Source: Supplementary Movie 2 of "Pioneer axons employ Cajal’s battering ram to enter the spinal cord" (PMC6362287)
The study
The authors use spinning disk confocal time-lapse imaging in living, anaesthetised zebrafish embryos to ask how the first (pioneer) axon of a dorsal root ganglion (DRG) behaves at the dorsal root entry zone (DREZ), the boundary between the peripheral and central nervous systems, which is lined by radial glia.

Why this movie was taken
It is part of the basic description of actin in pioneer axons, with no drug or lesion described. The animal is Tg(sox10:lifeact-gfp): Lifeact-GFP, a marker of F-actin, is expressed under sox10 regulatory sequences, which label DRG cells (neuron and glia). Single greyscale panel, brighter meaning more Lifeact-GFP signal; radial glia are not labelled. The red circle marks the navigating pioneer axon. It is an excerpt of a 24-h recording from 48 to 72 h post fertilization, with confocal z-stacks every 5 min; the printed clock runs from 0 to 1090 min. Playback is 10 frames per second. No scale bar is visible.

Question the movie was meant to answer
How is F-actin distributed in the pioneer axon's growth cone over time, and does this or the growth cone's shape differ with its position relative to the DREZ?

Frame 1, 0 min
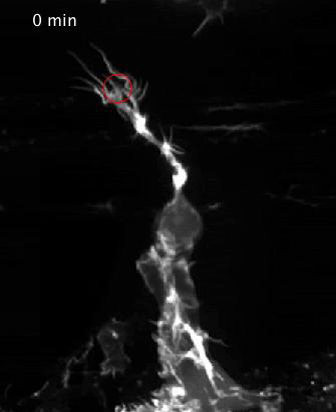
A dorsal root ganglion neuron is sending its pioneer central axon dorsally toward the spinal cord while its peripheral side faces ventrally. At the axon's tip, the growth cone explores with filopodia, bundles of parallel actin filaments that lengthen by polymerising at their tips and are drawn back by retrograde flow. To reach its targets, it must stop at the DREZ and cross a boundary lined by radial glia. In other invading cells, breaching such barriers relies on concentrated, protrusive actin, so the recording asks whether F-actin and growth cone shape change with position at the DREZ.

At the start, the growth cone appears to be navigating. It splays into a fan of long, thin filopodia, mostly pointing forward, and its Lifeact-GFP is spread among them rather than gathered into one focus. The strongest F-actin lies behind it, in swellings along the shaft, one bearing short lateral filopodia; thickness may add to that brightness. The rounded cell at the axon's base is probably the neuron's soma, with dim, diffuse signal. Below it, sox10-expressing cells, probably including ganglion glia, show bright edges and processes. Because radial glia are unlabelled, the growth cone's distance from the DREZ cannot be read directly yet.

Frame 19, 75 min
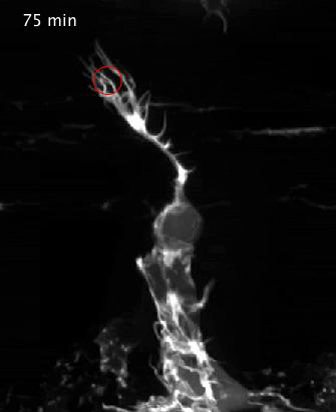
The growth cone is still navigating, and its filopodia turn over far faster than the axon advances. Over 75 min the filopodia were repeatedly replaced and reoriented while the base of the growth cone barely moved, so polymerisation and retraction probably come close to balancing. The splayed fan is now a narrower, more parallel brush pointing dorsally. Lifeact-GFP remains spread along these bundles, with no compact focus at the leading edge; the brightest spot is still the neck just behind.

Behind it the axon is consolidating: the middle swelling, which bore side filopodia until about 60 min, has thinned, and the one nearest the soma has shrunk. This probably reflects actin disassembly or redistribution as the shaft matures, though material moving along the axon could also explain it. A few curved filopodia persist near the neck.

Within the ganglion, sox10-expressing cells, probably glia, keep remodelling their actin-rich edges. One extended a long side process by 25–40 min that has since shortened and thickened.

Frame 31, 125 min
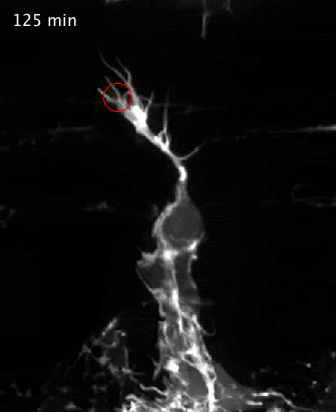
The growth cone has partly withdrawn and is probing again, still without net advance. Its fan shortened from about 90 min, leaving a stubby brush by 115 min, while Lifeact-GFP at the neck grew into a larger, brighter mass. By 125 min a few long, forked filopodia had regrown dorsally. Retraction probably outran polymerisation for a while, and retrograde flow may have carried actin back into the neck, although compaction alone could also brighten it. This mass sits behind the filopodia, so it is not clear evidence of a focused, invasive structure at the tip.

The shaft is less settled than I suggested at 75 min: a side filopodium appeared near the swelling closest to the soma by 90–100 min and lengthened, and an actin-rich patch farther along has sprouted a long one. Such shaft filopodia can precede branching in other neurons, but none has become a branch here.

In the ganglion, the probable glia withdrew the short side process and reshaped their edges beneath the soma.

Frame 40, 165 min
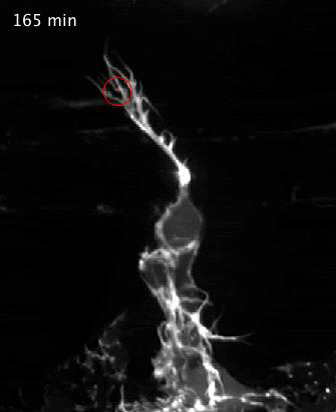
The growth cone has spread its actin back into exploration. The compact neck mass loosened by 140 min and was largely gone by 150 min, while long, forked filopodia filled out the fan, with Lifeact-GFP distributed along them. Renewed polymerisation into bundles probably replaced the compaction. The mass's dispersal without forward movement supports reading it as a passing state of a navigating growth cone rather than an invasive structure. The axon still shows little net advance.

Along the shaft, the side filopodium near the soma was mostly withdrawn by 140 min, and the long one farther out shortened to a small loop by 165 min, so neither became a branch. The swelling nearest the soma has enlarged and is now the brightest F-actin on the axon. Local assembly or actin arriving from the neck could explain this, but no transfer is visible.

In the ganglion, a probable glial cell extended a thin side process from about 140 min, which thickened and forked at its tip by 165 min.

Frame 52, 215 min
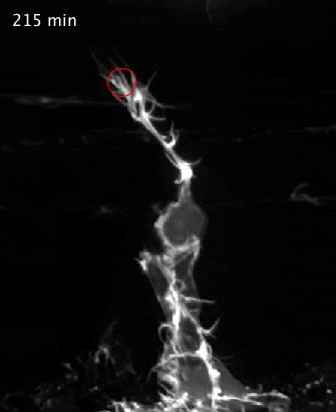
The growth cone is still sampling its surroundings, but its F-actin is gathering again. The forked fan drew together by about 180 min. From 195 min new filopodia spread sideways, and by 215 min the forward filopodia are thin and dim while Lifeact-GFP brightens in several patches at their bases. Filopodial actin has probably been drawn back or bundled there, though folding or overlap could add brightness. These patches lie farther forward than the earlier neck mass, but they are multiple and the axon has not clearly advanced, so this is not yet a focused invasive structure.

The shaft patch that made the loop regrew filopodia by 180 min, now reduced to a curved hook, suggesting a persistent site of actin assembly rather than a branch. The soma-side swelling stays bright and has sprouted short filopodia.

In the ganglion, the probable glia withdrew the forked side process after 180 min, while a neighbouring process straightened outward, so probing shifted between sites.

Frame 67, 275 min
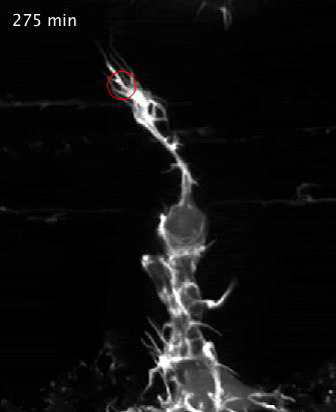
The growth cone has moved back to forward probing without advancing. Its forward filopodia shortened around 240 min, then regrew by 255–265 min as a narrow, nearly parallel set. By 275 min one bundle carries more Lifeact-GFP than its neighbours, probably from added or merged filaments, though overlap could contribute. The patches at the filopodial bases have merged into a bright, elongated neck, and the side filopodia there have curled into loops. Because F-actin is divided between neck and bundles, this still looks like navigation.

The soma-side swelling lost most of its signal within about 10 min, leaving a thin shaft with short, changing filopodia. Such rapid loss fits a transient actin accumulation that disassembled or dispersed; no movement toward the neck is visible.

In the ganglion, a probable glial side process lengthened and bent by 240 min, then persisted, outlasting earlier ones. Farther ventrally, an actin-rich node brightened by 265 min and now radiates several filopodia, a new site of protrusion.

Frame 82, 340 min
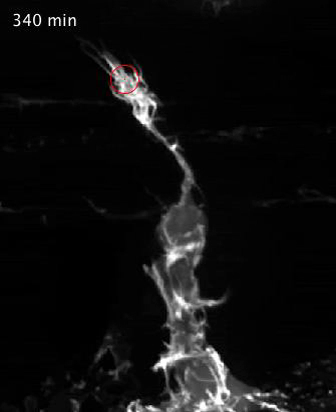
The growth cone is filling in with F-actin ahead of its old neck, while the neck itself barely moves. A bright patch gathered at the filopodial bases by 295 min, spread into a rounded, mottled body by 310–315 min, and by 340 min is an elongated meshwork with filopodia still projecting dorsally. Branched actin assembly between the bundles probably contributes, as in lamellipodial growth cones elsewhere, though folded or overlapping filopodia could look similar. Because the signal is broad rather than a single compact focus, this still fits navigation, perhaps with slight forward spread of the growth cone body.

The shaft is smoothing as most filopodia near the soma withdraw, but its outer actin patch persists as a small spot.

In the ganglion, F-actin along the soma's flank faded as a band beneath the soma brightened, probably cortical remodelling at a neuron–glia contact. The long side process shortened but persists, and the ventral node lost most of its radiating filopodia, so its burst of protrusion was temporary.

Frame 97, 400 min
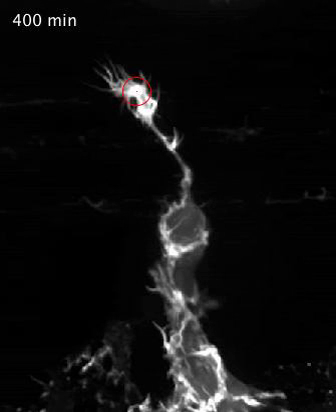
The growth cone is concentrating its F-actin, the strongest candidate so far for a switch away from navigation. The broad meshwork shortened toward the nearly fixed neck as Lifeact-GFP brightened within it by 380 min. By 400 min it is a dense central focus with shorter, splayed filopodia ahead. Local assembly, retrograde flow and contraction could all contribute, and folding would add brightness. Unlike the 125-min mass, this focus lies in the growth cone body, as expected of an invasive structure. However, the axon has not advanced and the DREZ is unlabelled, so persistence will be the test.

The shaft's outer patch sprouted a long filopodium by 390 min that then shortened, again showing a persistent protrusive site without a branch.

In the ganglion, F-actin brightened along the soma's flank and lower edge, perhaps where glia contact it. The long side process that had outlasted earlier ones was largely lost after 365 min, while probable glia on the opposite flank extended a thin process and then a fan of short ones.

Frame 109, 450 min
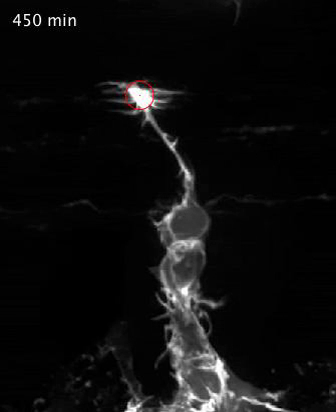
The growth cone has probably switched from forward exploration to a compact, actin-rich state, and the focus flagged at 400 min has passed its first test by persisting. Between 410 and 425 min the dorsal fan collapsed and the looped neck merged with the focus. Since then, one dense Lifeact-GFP mass has held its place at the axon tip to 450 min, too bright to compare intensities within it. Actin assembly and contraction of the old meshwork could both contribute.

Its filopodia now extend to both sides, roughly parallel to the body axis. Contact with a boundary such as the DREZ could redirect them this way, and concentrated F-actin would suit invasion, but radial glia are unlabelled and no crossing or advance is visible.

The shaft's outer patch has shrunk. In the ganglion, F-actin faded along the soma's flank and now outlines a rounded neighbour beneath it, probably a glial cell reshaping its cortex, while a side process has strengthened further ventrally.

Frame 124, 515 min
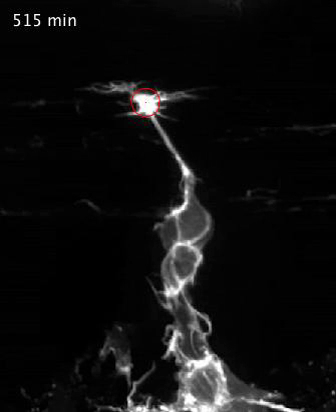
The growth cone is holding its compact state: one dense Lifeact-GFP focus has lasted over an hour since 450 min, far longer than the neck mass at 125 min, which strengthens the case for an invasion-like structure. Its filopodia have lengthened along the body axis into wispy, branching bundles on both sides. They stay near their original level while the focus has settled slightly ventrally, as if the filopodia were anchored and the actin-rich core pulled back. DRG axons elsewhere split into rostral and caudal branches after entry, so these could be early arms, but contact with a boundary could also spread them, and entry is not shown.

The shaft lost its outer patch by 490 min and straightened, which suggests tension as well as maturation.

In the ganglion, F-actin now sharply outlines the soma, a cell on its flank and the rounded cell beneath, probably reflecting cortical actin at their contacts, although focus shifted around 470–490 min. Ventrally, side processes visible at 450 min are gone, and a curved one is present by 500 min.

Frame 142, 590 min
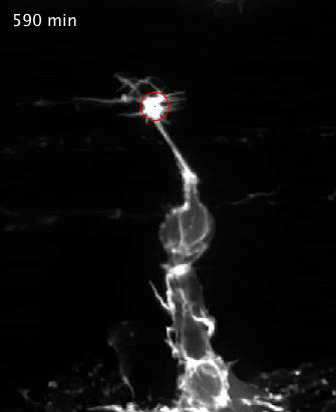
The growth cone is still holding its compact F-actin focus, now for more than two hours, so the state looks stable rather than a passing contraction. The focus has slid slightly along the body axis, and its filopodia have been rebuilt: the wispy bundle on one side became crossed, looping filopodia arching dorsally by 575 min, while a long thin process extended along the axis beside them. Constant turnover around a stable core suggests the filopodia are not yet settled rostral and caudal arms, and entry is still not shown.

The main change is in the ganglion, where the rounded cell beneath the soma has probably divided. It elongated by 540 min with a line of F-actin across it, and by 550 min it had broken up into irregular lobes. From 565 min an intense F-actin band separates an upper part against the soma from a lower one that lengthens ventrally, as expected of cytokinesis. The rounding I called cortical reshaping at 450 min was therefore probably preparation for mitosis, though without a chromosome marker, two cells moving apart remains possible.

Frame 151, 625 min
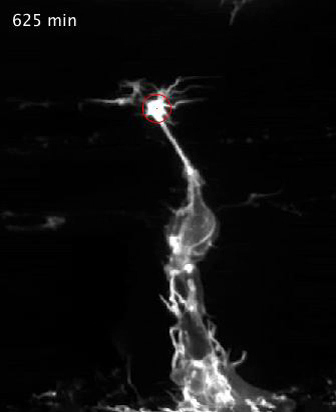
The growth cone keeps its compact F-actin focus while its filopodia are rebuilt on the opposite side, which further supports a stable core with a labile fringe. The crossed filopodia have clumped together and the long axial process had shortened by 600 min. From 615 min several filopodia lengthened on the other side, and they now curve from dorsal to along the body axis. Polymerisation probably shifted between sites. The focus has not advanced and entry is still not shown.

In the ganglion, the F-actin band beneath the soma shrank to a small spot by 615 min. A cytokinetic ring closing would look like this, but so would a cell contact losing actin, and the band's roughly 45 min of persistence is long for a ring, so division remains unproven. The cell on the soma's flank then gathered a bright patch low on its edge by 625 min, perhaps by cortical contraction. The rounded ventral cell's smooth outline broke into irregular bright patches, which could be blebbing, remodelling or the start of a division.

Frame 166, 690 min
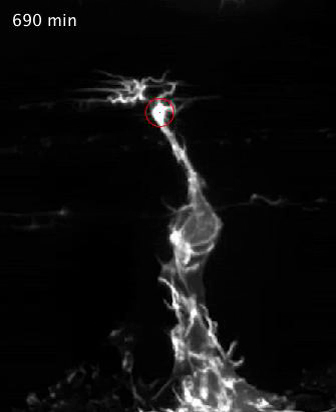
The growth cone's compact state is winding down while a side arm gains F-actin. The focus has shrunk gradually since about 600 min, to roughly 60% of the bright area it had at 590 min, and has kept settling ventrally, while the soma's level did not change. Since 425 min it has come about 15% closer to the soma, which suggests retraction or contraction of the shaft. The clumped filopodia on one side meanwhile spread from 665 min into a brighter meshwork with many filopodia parallel to the body axis, only thinly joined to the axon tip, while those opposite shortened. Actin may be reassembling from the focus into this arm, although no transfer is visible. The pattern fits a turn following entry, but protrusion along an uncrossed boundary would look similar.

The shaft, which I had thought was maturing, has thickened and regrown short filopodia. Actin released from the focus or glia extending along the axon could explain this.

In the ganglion, the spot beneath the soma persisted to 675 min, so it could be a midbody-like remnant or a contact; division stays unproven. By 690 min F-actin had built up along the soma's lower flank. Farther ventrally, probable glia extended a new side process by 675 min.

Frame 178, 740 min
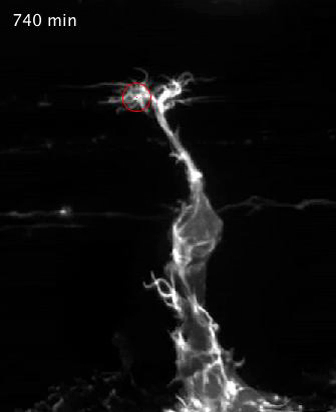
The growth cone has dissolved its long-lived F-actin focus and reorganised into two arms, the clearest change of state since compaction. At 700–710 min the focus was still a bright bulb, smaller and with a branch rising from it. By 715 min it was gone, replaced by a fork at the level of the filopodia that had previously lain dorsal to it, so the bright axon tip regained a short distance dorsally, about what it had lost while compact. From 715 min one arm carries a rounded, mottled Lifeact-GFP meshwork with filopodia along the body axis, resembling a new growth cone. The other is a bright, bent stalk whose filopodia curl by 740 min. Disassembly of the focus with assembly in both arms probably underlies this. Focus, short advance and fork are the order expected if the axon entered and bifurcated, though without labelled radial glia entry remains inferred.

The shaft grew long, looping side filopodia at 705–730 min, mostly lost by 740 min, while an actin spot persists near the soma.

In the ganglion, F-actin on the soma's lower flank dimmed, and a probable glial side process below extended and curled into forks.

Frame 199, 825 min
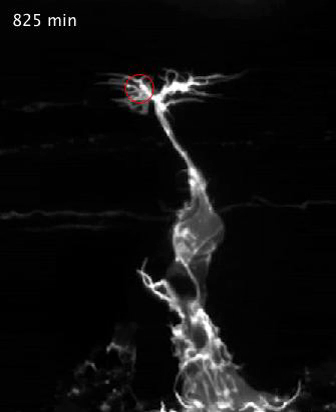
The axon is holding its two-armed form, and the arms are diverging in F-actin organisation. One arm kept a looping, curled tip through 795 min, then by 825 min straightened along the body axis as a bright stalk with long, nearly parallel filopodia. The other's rounded meshwork has opened into separate filopodia plus a dim ventral lobe, with Lifeact-GFP strongest near the fork, and has not advanced. Bundled polymerisation probably now dominates in the straighter arm. The fork has lasted nearly two hours without a compact focus re-forming, which favours lasting rostral and caudal branches over spreading at a barrier, though entry remains inferred.

The shaft has lost its side filopodia and thinned, while the actin spot near the soma has broadened, again consistent with consolidation.

In the ganglion, a thin strand now stands out below the soma, perhaps the peripheral axon, a glial process or a contact between cells. The probable glial side process lost its loop by 775–785 min, leaving a hook, then forked again by 810–825 min. Farther ventrally, a dim sox10-expressing cell beside the ganglion, present since the start but nearly invisible at 740–750 min, brightened again from 765 min, through renewed actin assembly or a return into focus.

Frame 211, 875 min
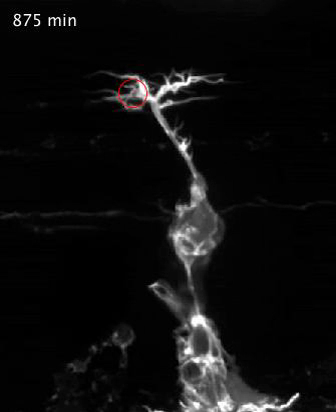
The axon keeps its fork, now for more than two and a half hours since 715 min, while F-actin is redistributed within the arms. In the arm with the ventral lobe, Lifeact-GFP gathered near the fork by 850–865 min, then partly loosened into filopodia along the body axis as the lobe shrank. This was briefer than the earlier invasion-like focus and is more likely local growth cone remodelling. The other arm thinned and sprouted short dorsal filopodia without lengthening. Two lasting arms still favour bifurcation after entry, but entry remains inferred.

The shaft is not as consolidated as I suggested at 825 min: a long filopodium rose alongside it by 850 min, then shortened, leaving an actin spot with several short filopodia.

In the ganglion, the strand below the soma straightened and now meets it at a tapered base, which suits a peripheral axon under tension, though a glial process is possible. F-actin on the soma's lower side became a mesh. The probable glial side process lost its forks, leaving a shorter, veil-like protrusion, and the dim neighbouring cell rounded up on a thin stalk.

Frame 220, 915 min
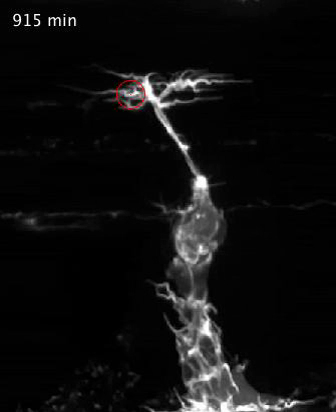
The axon is keeping its fork, now for over three hours, while both arms probe further along the body axis. The arm that carried short dorsal filopodia has spread them into a near-parallel brush with a longer leading filament, and a filopodium opposite has lengthened past the ventral lobe. The arms' bright cores barely moved, so this is filopodial polymerisation more than branch growth. It still fits bifurcation after entry, which remains inferred.

The shaft filopodia shrank to a hook by 900 min and a spot by 915 min, while F-actin gathered where the axon leaves the soma, first with short filopodia and then as a compact cap. This could be local assembly in the neuron or a glial edge gripping the axon.

Ventrally, sox10-expressing cells are closing on the soma: dim cell bodies fill the gap from 900 min and the actin mesh reaches dorsally. Probable glia may be migrating along the strand, though a focal shift could contribute, as the dim neighbour faded too. The strand now bows, weakening my tension reading at 875 min.

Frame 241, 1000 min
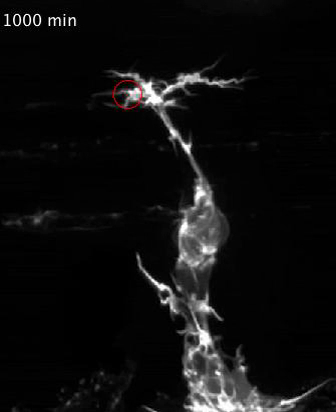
The axon is keeping its fork, now for nearly five hours, while its two arms diverge again in F-actin organisation. One arm's brush has condensed into a bright, kinked stalk with a dorsal side filopodium, probably through bundling and filopodial withdrawal, with little gain in length. In the other, long filopodia shortened after 950 min and Lifeact-GFP gathered near the fork by 985–1000 min. This resembles the brief gathering at 850–865 min more than a new invasive focus. Lasting arms still favour bifurcation after entry, which remains inferred.

The shaft sprouted a long filopodium by 975 min that had shortened by 1000 min, and the cap at the soma loosened into a mesh, so both are transient.

In the ganglion, a probable glial side process lengthened dorsally by 925–940 min and then held, while one opposite grew by 950 min and partly withdrew. Dim cell bodies still separate the soma from the ventral mesh, so the closing I suggested at 915 min has stalled.

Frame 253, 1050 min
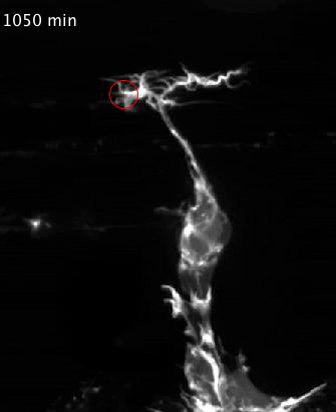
The axon keeps its fork, now for over five and a half hours, while both arms mostly rebuild filopodia without clear branch growth. One arm sprouted curled dorsal filopodia by 1015–1035 min, lost most of them, and by 1050 min was a thinner, wavy stalk of similar length. Filopodial withdrawal and slackening could explain the waviness. In the other, the long axial filopodia withdrew by 1040 min, leaving a short, bright core ending in a dim lobe with small curled filopodia. F-actin is therefore divided between core and fringe, not a renewed invasive focus. Entry remains inferred.

The shaft lost its side filopodia by 1025 min and smoothed, as it has before.

In the ganglion, the probable glial side process shortened steadily from 1015 min to a forked stub, while its opposite was replaced by upright spikes forming an actin-rich cup facing the soma. Ventrally, the mesh resolved into a thick F-actin band along one cell's edge, perhaps a strengthened contact. The strand below the soma briefly bore a side spur at 1015 min but persists, running between dim cell bodies toward the cup. It could be a contact between those cells, a glial process or the peripheral axon.

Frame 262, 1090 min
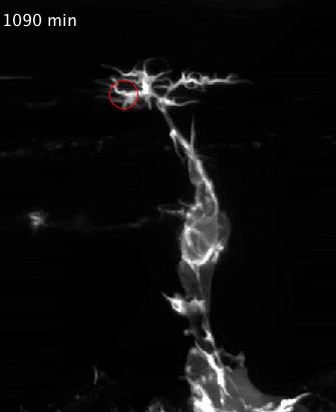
The axon ends the recording still forked, more than six hours after 715 min, with F-actin divided between two arms that probe without clear branch growth. The wavy arm straightened by 1090 min, with curled filopodia along it. The other arm's dim lobe brightened as filopodia radiated around its core, probably through renewed polymerisation.

The main change is along the shaft. A second strand had separated from its base by 1065 min, fine spikes rose beside it by 1075 min, and by 1090 min a veil-like, tapering extension reaches up from the soma, ending near a long dorsal spike. Glia following the pioneer are a good candidate: in other zebrafish, fan-shaped sox10-expressing glia travel behind the growth cone and stay on the peripheral part of the axon (PMC5397050). A second neuron's process, or the shaft itself widening, remains possible.

In the ganglion, F-actin strengthened along the rounded cell's lower edge, while the glial stub and cup became more compact and the ventral band frayed.

Overall, F-actin was mostly spread through filopodia during navigation, concentrated in a focus for about five hours on the clock, then divided between arms. That order fits invasion and bifurcation, but without labelled radial glia its link to the DREZ remains inferred.

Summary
A DRG pioneer axon explores with a growth cone whose filopodia lengthen by actin polymerisation and are withdrawn by retraction and retrograde flow. From 0 to about 380 min, this growth cone rebuilt its filopodia repeatedly with little net advance. Lifeact-GFP was mostly distributed among them, apart from passing accumulations such as the neck mass at 125 min. F-actin gathered within the growth cone by 400 min, the dorsal fan collapsed by 425 min, and one dense focus then persisted, shrinking from about 600 min, until about 710 min while the filopodia around it turned over. By 715 min a fork had replaced it after a short dorsal gain. The two arms remained until 1090 min, probing along the body axis with little lengthening. This order fits invasion followed by bifurcation, although entry was not seen directly. Meanwhile, sox10-expressing cells, probably including glia, kept extending and withdrawing processes, and by 1090 min a veil-like extension lay along the shaft.

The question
This movie answers the question partly. It shows clearly that F-actin distribution and growth cone shape change over time: actin is spread among forward filopodia at 0 and 275 min, concentrated in one compact focus with filopodia mainly along the body axis at 590 min, and divided between two arms at 825 and 1090 min. The link to position is inferred, because radial glia are unlabelled and a side view cannot show crossing in depth. The study's companion recording with labelled radial glia shows the same order over the cord: focus, slight ventral settling, then two arms. One arm there kept lengthening, unlike here. The focus is too bright to compare intensities within it, compaction could add brightness, and this is one axon.

Durations follow the printed clock, but the image changes only every 10–15 min on it, against the stated 5-min stacks. Brief events may be missed; if the images are consecutive stacks, all durations are 2.5 times too long.

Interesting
First, filopodia spread along the body axis by 425 min, nearly five hours before the fork. They may anticipate the arms' directions, or a boundary may deflect them. I am moderately sure of the order but not the cause. Imaging many axons with labelled radial glia would test this.

Second, actin gatherings differed in duration: the 125-min neck mass dispersed within about half an hour, whereas the focus lasted about five hours and came about 15% closer to the soma as the shaft straightened. A related study gives about 40 min for developmental actin concentrates (PMC6996490), so this one is unusually long, or the clock overstates it. Sustained assembly, perhaps with contraction, may be needed before forking. The difference in duration is clear; the mechanism is a guess. Timed Arp2/3 or myosin II inhibition, with laser cuts to measure shaft tension, would test it.

Third, the veil-like extension beside the shaft at 1090 min could be glia following the pioneer, a second neuron's process or shaft widening. Glia are favoured, because fan-shaped sox10-expressing glia are known to travel with pioneer axons (PMC5397050), but the extension develops only in the last images. Separate neuronal and glial membrane labels and longer recording would distinguish these.

